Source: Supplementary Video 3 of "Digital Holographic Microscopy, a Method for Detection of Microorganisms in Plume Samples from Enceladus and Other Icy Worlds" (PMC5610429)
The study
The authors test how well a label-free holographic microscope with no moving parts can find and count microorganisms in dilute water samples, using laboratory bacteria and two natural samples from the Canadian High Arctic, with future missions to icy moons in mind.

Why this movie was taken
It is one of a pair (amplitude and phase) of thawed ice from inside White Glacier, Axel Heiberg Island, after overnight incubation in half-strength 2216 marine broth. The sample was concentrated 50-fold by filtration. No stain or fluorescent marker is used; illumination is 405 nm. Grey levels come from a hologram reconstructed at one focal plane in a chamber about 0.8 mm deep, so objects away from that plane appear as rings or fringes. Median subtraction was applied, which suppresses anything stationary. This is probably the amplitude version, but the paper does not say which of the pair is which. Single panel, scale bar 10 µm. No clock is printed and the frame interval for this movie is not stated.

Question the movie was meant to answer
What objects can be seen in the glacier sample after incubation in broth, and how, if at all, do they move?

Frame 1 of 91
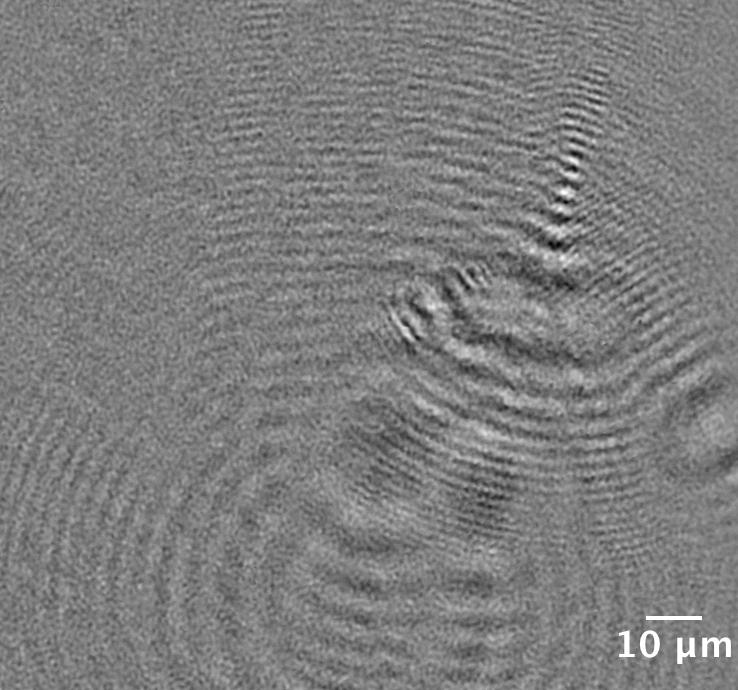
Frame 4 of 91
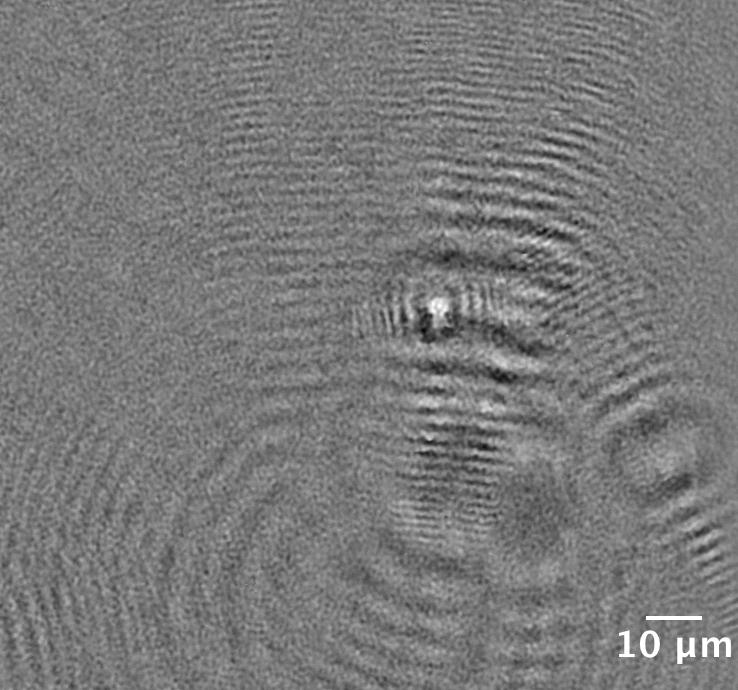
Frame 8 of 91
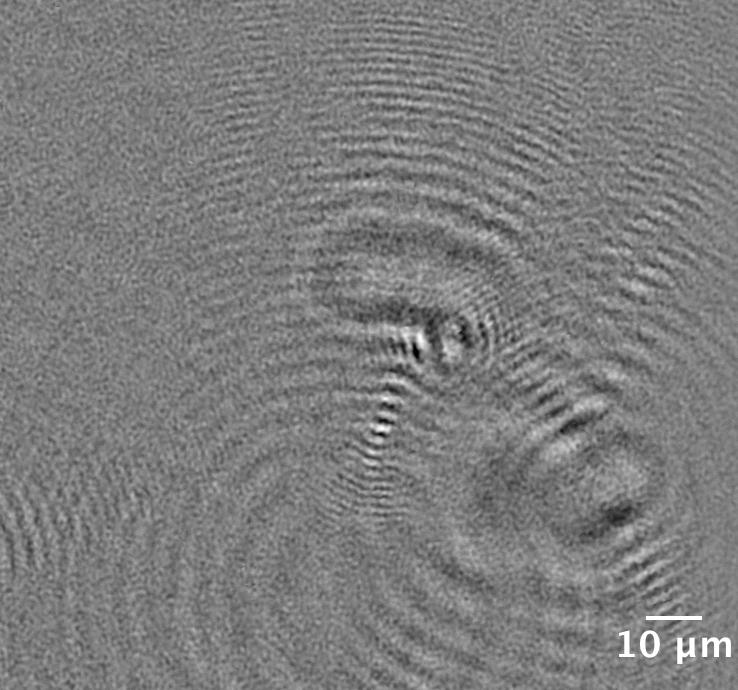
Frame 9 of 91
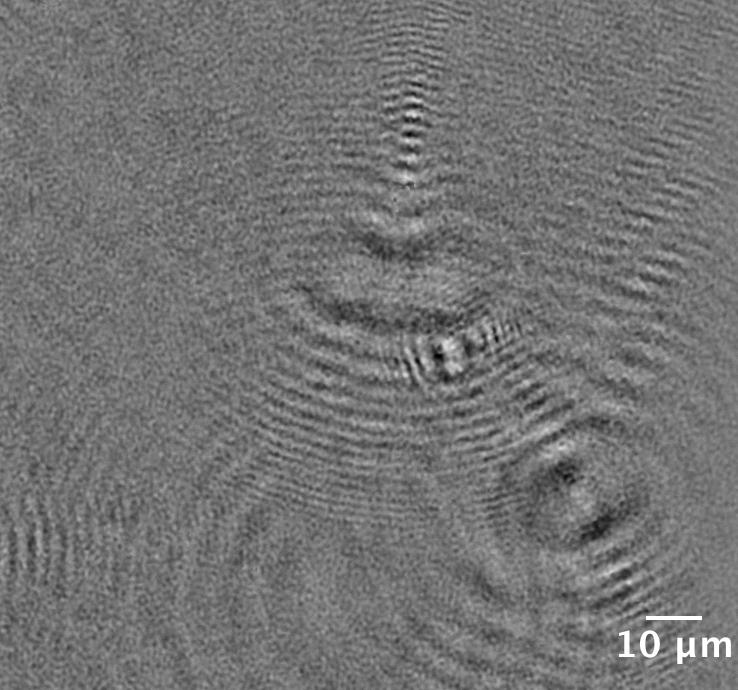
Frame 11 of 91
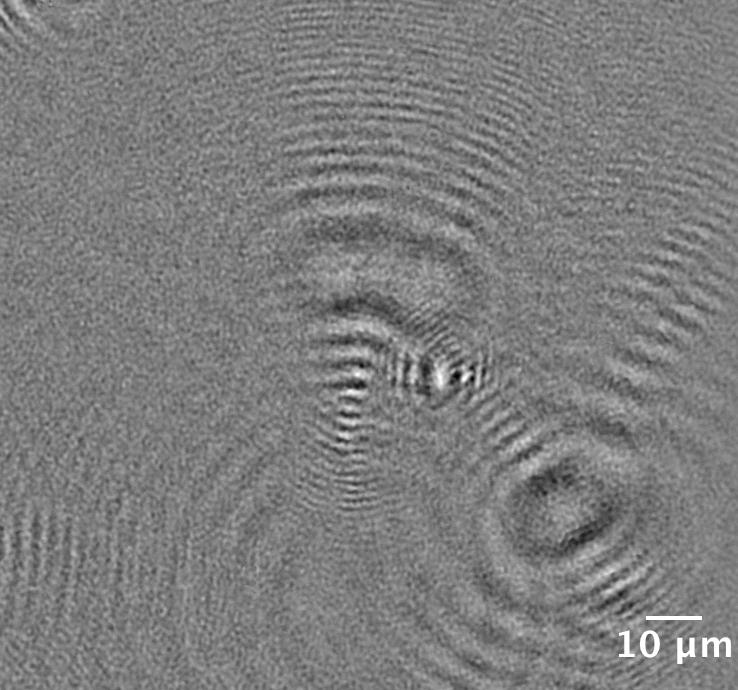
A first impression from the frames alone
The roll of the bent filament may be stroboscopically sampled, so its true rate could be recoverable. Seen: the narrow scattered fan swaps sides at nearly every new sampled image (up in 9, down in 11, up in 13, down in 16; again 20/21/23, 28/29, 31/32). A few nearly symmetric states break this up (about 18, 25 and 41), and the same side sometimes persists (34 to 36). Inference: alternation with occasional slips is what a steady roll close to an odd number of half turns per image would give, with the slips as a beat. Established: bodies of flagellated bacteria counter-rotate against their flagella. If the roll is this regular, it gives a label-free reading of motor-driven rotation in a glacier microbe, which the background does not mention. Repeated frames and an unstated interval prevent a rate from this copy.

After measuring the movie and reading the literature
One curved glacier microbe rolls as it swims
Refocusing the published movies shows one curved, 24-micrometre-long glacier microbe whose bend flips in 23 of 26 successive pictures, best read as a body roll of about half a turn per picture at a rate that is not clock-steady.

The bent filament is real, and in the one example available it very probably rolls. Two tests limit the claim. Depth along the rod, which would separate roll from planar flexing directly, was too noisy. The rate could not be tested, because the image interval is unstated.

The movie is reconstructed far from this cell's plane, so what is visible is a defocused oval with a fan of fringes. Videos 3 and 4 are two channels of the same holograms with identical repeated frames. I combined them and propagated the field; cells at several depths came into focus, which is the positive control. The filament sharpened into one curved rod with a faint kink or gap.

Over 27 unique images the bend reverses in 23 of 26 successive pairs, by up to about 2.9 um. Projected length stays near 24 um and focus depth barely changes. That excludes focal crossings and makes chance negligible. The apparent persistence from 34 to 36 came from skipping image 35. Bend and tilt lie near a ring (p 0.007), as a slightly non-planar rigid body turning about its axis would give.

The first reader's idea of one steady roll with slips as a beat is only half supported. Short stretches fit 0.46 to 0.50 cycles per image, but the whole passage does not fit well (R2 0.68), and phase drifts one way and then further back. Uneven image timing remains possible at about 15%. A neighbouring rod advances evenly and independently, against it; yet adding that rod's steps to the filament's tightened the link with phase, which speaks for some shared timing.

Phase advance also tends to fall when the filament's own step falls (r 0.47, permutation p 0.011). The smoothed link is stronger (r 0.81), but 8% of circular shifts equal it. If roll and speed are proportional, an assumption, the lowest alias in one sense fits best at about 6.9 um per turn. I give this distance-locked reading 0.3. At 6.67 frames per second, stated for other runs, it would be about 3.2 turns per second.

Flagella, cell identity and the cause of the rate changes are untested. Motor counter-rotation is inferred from known bacterial swimming. Nothing here extends to other cells in the sample.

In the parts of the source paper I read, and in Figures 5 and 6, this roll is not reported. The behaviour itself is known: long curved Enterobacter swim by rigid rotation, and Helicobacter body rotation has been measured. This is a new case of a known kind. Its use is to show that such published movies can be refocused into a measurable swimming cell.

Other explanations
(a) Focal-plane crossings: under 3%; focus stays -214 to -219 um and the in-focus shape itself reverses. (b) Display or parity artefact: under 2%; alternation slips parity and the neighbouring rod does not flip. (c) Random reorientation: under 2%; 0 of 20,000 shuffles. (d) Planar flexing or undulation: about 7%; constant length and alternating bend fit it too, the bend-tilt ring speaks against it, and the decisive depth test failed. (e) Steady roll sampled at uneven intervals: about 15%. Against: second rod's 18 steps are 3.5-4.5 um, do not rise across repeated slots (4.02 and 3.89 um), and do not correlate with the filament's (r -0.30, p 0.23). For: adding the second rod's steps strengthened the link to phase advance (|r| 0.76, p 0.0003, against 0.63 for the filament alone), although its own steps alone did not reach significance (|r| 0.27, p 0.28). (f) Steady roll with phase error: about 5%; the departure accumulates over many images. (g) Higher aliases or the opposite sense: about 50% together. Rivals e-g concern rate, not whether the body rolls.

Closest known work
Nearest: PMC9241836 (opened, passages): elongated, curved Enterobacter swim by rigid-body rotation, shown by centreline and 3-D fitting in phase contrast; 359 cells; angular speed falls with length while speed stays about 30 um/s. Same: long curved swimmer whose changing projection is read as body roll. Differs: cultured strain, rotation followed over consecutive revolutions. PMC10058440 (opened, passages): Helicobacter body counter-rotation at 100-200 frames per second, with distance per body turn (V/Omega) used. PMC3917375 (opened, passages): trapped E. coli body rotation near 10 Hz. Not opened, abstract only: PMC6023239 (holography of sperm roll), PMC4728210 (holographic microscope on sea ice). Left as new: one instance in incubated glacier ice, recovered by refocusing published amplitude and phase movies.

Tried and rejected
Per-column depth for out-of-plane bend: noisy and two-valued, unusable. Whole-passage single frequency: R2 0.68 by unique image; 0.48 by file slot, not above its shuffle 95% level of 0.49. Repeated slots as a clock: steps no larger across them; mean phase advance 181 deg without and 159 deg with a repeat, SDs 40 and 57, difference not tested. Second-rod bend: 0.28 cycles per image, R2 0.72 against shuffle 99% of 0.68, 19 images; its angle shows no lag-1 alternation (0.01). Phase-locked centroid wobble as source of the speed link: removing it left r at 0.47. The compact cell and the top-left rod were refocused or seen but not scored for roll.

